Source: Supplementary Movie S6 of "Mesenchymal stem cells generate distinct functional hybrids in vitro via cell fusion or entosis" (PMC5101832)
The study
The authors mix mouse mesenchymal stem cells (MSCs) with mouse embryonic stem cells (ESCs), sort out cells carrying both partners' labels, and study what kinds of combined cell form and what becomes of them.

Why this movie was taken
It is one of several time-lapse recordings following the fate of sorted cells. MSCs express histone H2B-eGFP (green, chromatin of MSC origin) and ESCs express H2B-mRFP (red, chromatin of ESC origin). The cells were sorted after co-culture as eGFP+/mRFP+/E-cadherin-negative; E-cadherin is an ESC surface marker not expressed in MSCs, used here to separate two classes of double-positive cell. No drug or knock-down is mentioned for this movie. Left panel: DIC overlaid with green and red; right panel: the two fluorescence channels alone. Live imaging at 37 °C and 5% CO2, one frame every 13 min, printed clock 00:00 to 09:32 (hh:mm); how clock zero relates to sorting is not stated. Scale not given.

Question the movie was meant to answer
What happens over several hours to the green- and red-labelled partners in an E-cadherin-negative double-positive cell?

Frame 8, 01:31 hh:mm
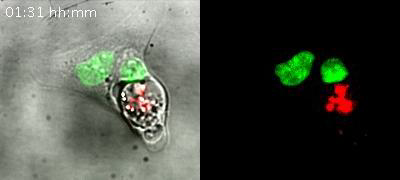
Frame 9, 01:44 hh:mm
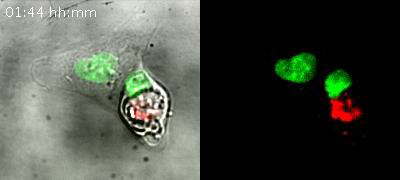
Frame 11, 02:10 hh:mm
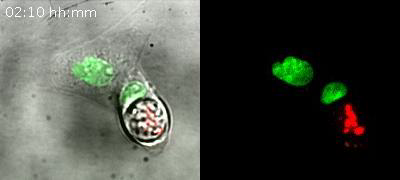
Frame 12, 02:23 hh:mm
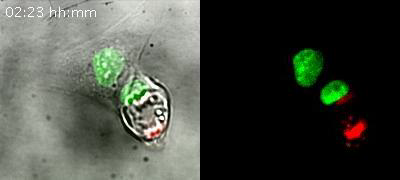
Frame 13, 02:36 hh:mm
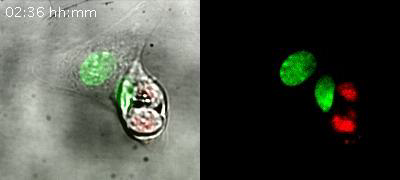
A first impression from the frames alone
An ESC enclosed in an MSC goes through mitosis while the host nuclei stay in interphase. Seen: the mRFP nucleus becomes ragged (01:18), collapses into a lumpy cluster (01:31), forms an irregular bar (01:57-02:10), separates into two opposed masses (02:23) and ends in two rounded bodies with a cleft between them (02:36). One outer boundary surrounds both bodies. Both H2B-eGFP nuclei keep interphase shape and texture, and no label mixing is seen. Known: nuclei in common cytoplasm are usually driven into condensation by a mitotic partner. Inference: the ESC was alive, kept its own cytoplasm and cell-cycle control, and divided inside the host. A double-positive, E-cadherin-negative cell can therefore be a live cell-in-cell structure rather than a hybrid, and its progeny could be miscounted as fusion products.

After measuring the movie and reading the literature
A swallowed stem cell divides inside its host
In one cell, an embryonic stem cell that appears enclosed within a mesenchymal stem cell condenses its chromosomes and splits them into two sets while the host nuclei stay at rest, which is what the authors made this movie to show.

In one cell, an embryonic stem cell (ESC) that appears to lie inside a mesenchymal stem cell (MSC) separates its chromosomes into two sets. The first reader saw this correctly. It is also what the authors say the movie shows, so it is not a new finding.

What cannot be tested comes first. There is one focal plane and no membrane, spindle or death marker, so enclosure, separate cytoplasm and completed division are inferences for this cell.

The red nucleus is round until 01:05, ragged at 01:18, and half its area at 01:31. It forms an irregular bar by 02:10 and two masses at 02:23, with a cleft at 02:36. Area falls to 0.39 of the start before larger, diffuse nuclei return. One free red cell in Movie S10 goes through the same sequence, although the frame edge clips it. Of five intact enclosed ESCs followed in S3, S6, S7 and S8, only this one condensed and split. One in S3 condensed but stayed a clump for about four hours. The movies were chosen by the authors, so this is no rate.

Neither MSC nucleus forms a plate or splits, and neither partner gains the other's histone label above bleed-through. In one fused cell (S10) both nuclei carry both labels and condense together. The contrast favours a separate, enclosed cell. One measurement goes partly the other way: the nearer MSC nucleus grows more uneven while the ESC is in mitosis, and briefly looks smaller. Most of this is a smooth gradient in a nucleus being deformed, and the far nucleus drifts too, but weak condensation is not excluded. After 02:36 the enclosed compartment looks like one two-lobed body, and its red signal dims and fluctuates, so the fate of the daughters is unknown.

The paper's S6 legend, Results and Discussion all state that internalised ESCs can divide. Sister cells show enclosure by beta-catenin and electron microscopy, and E-cadherin sorting is meant to keep them apart from hybrids. Lymphocytes dividing inside tumour cells were filmed earlier, and a review gives 9% and 0.8% for two breast lines. All main figures were viewed; none shows or counts this event.

One detail is left: separation took about 52 min here against about 10 min in the free cell. With one cell each, that is a lead only. Timing many enclosed and free divisions in one dish, with z-stacks, would decide it.

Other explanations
1. Death with nuclear fragmentation (about 6%). For: ragged mass, stray red pieces in frames 9-12, dimming at frame 14, later bright bodies. Against: two main masses, then re-expansion by frame 15. Comparisons: S7's dying ESC falls only to 0.72 of its starting area and stays one body; S3's lower ESC collapses to 0.33-0.48 and stays one clump for about 4 h, which could be death or mitotic arrest, so it is not a clean death control.
2. ESC on or beside the MSC (about 9%). For: one plane, no membrane dye. Against: sort, rim, indented host nucleus; sister cells, not this one, show full enclosure by beta-catenin and EM.
3. Fused cell with unsynchronised nuclei (about 3%). For: the nearer host nucleus becomes somewhat more uneven during frames 7-13. Against: no histone exchange, unlike S10.
4. Drift, splice or gain artefact (under 2%). Against: gradual change over 7 frames, largely in the red channel; no repeated frames among the 24 compared. Red brightness at frame 14 may be focus.

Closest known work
PMC5101832 (source, opened): the same event in the same movie; nothing of the main claim is left as new. PMC3610684 (opened at matching passages), nearest independent: NK92MI and Raji cells undergo mitosis inside tumour cells, with time-lapse; same heterotypic division inside a host, but lymphocytes in carcinoma lines. PMC9102690 (opened at matching passages): review giving inner-cell division of 9% for MCF7 and 0.8% for MCF10A, citing Overholtzer et al. (primary not opened); same behaviour, homotypic epithelial cells. PMC5505699 (abstract only): mitosis driving entosis, the opposite direction. PMC4696517 (abstract only): mitotic rounding under confinement, not cell-in-cell. Left as possibly new: only the slow timing, n = 1 against 1.

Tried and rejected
Label exchange: none above bleed-through. Host-nucleus condensation: no plate or splitting, but a modest texture rise in the nearer nucleus that I cannot fully assign. Second enclosed division: S3's upper ESC stays one body, slowly losing solidity (0.95 to 0.75); S3's lower ESC condenses without splitting; S7 none; S8 none, with two low-solidity frames from stray red or thresholding. Solidity alone is therefore not specific; the area drop with splitting is what separates cases. The first S10 measurement failed and was redone; its cell is cropped by the frame edge. Total red intensity was not used as DNA content because of saturation and dimming. Two searches on slow inner-cell mitosis found nothing directly on point in the listed results.

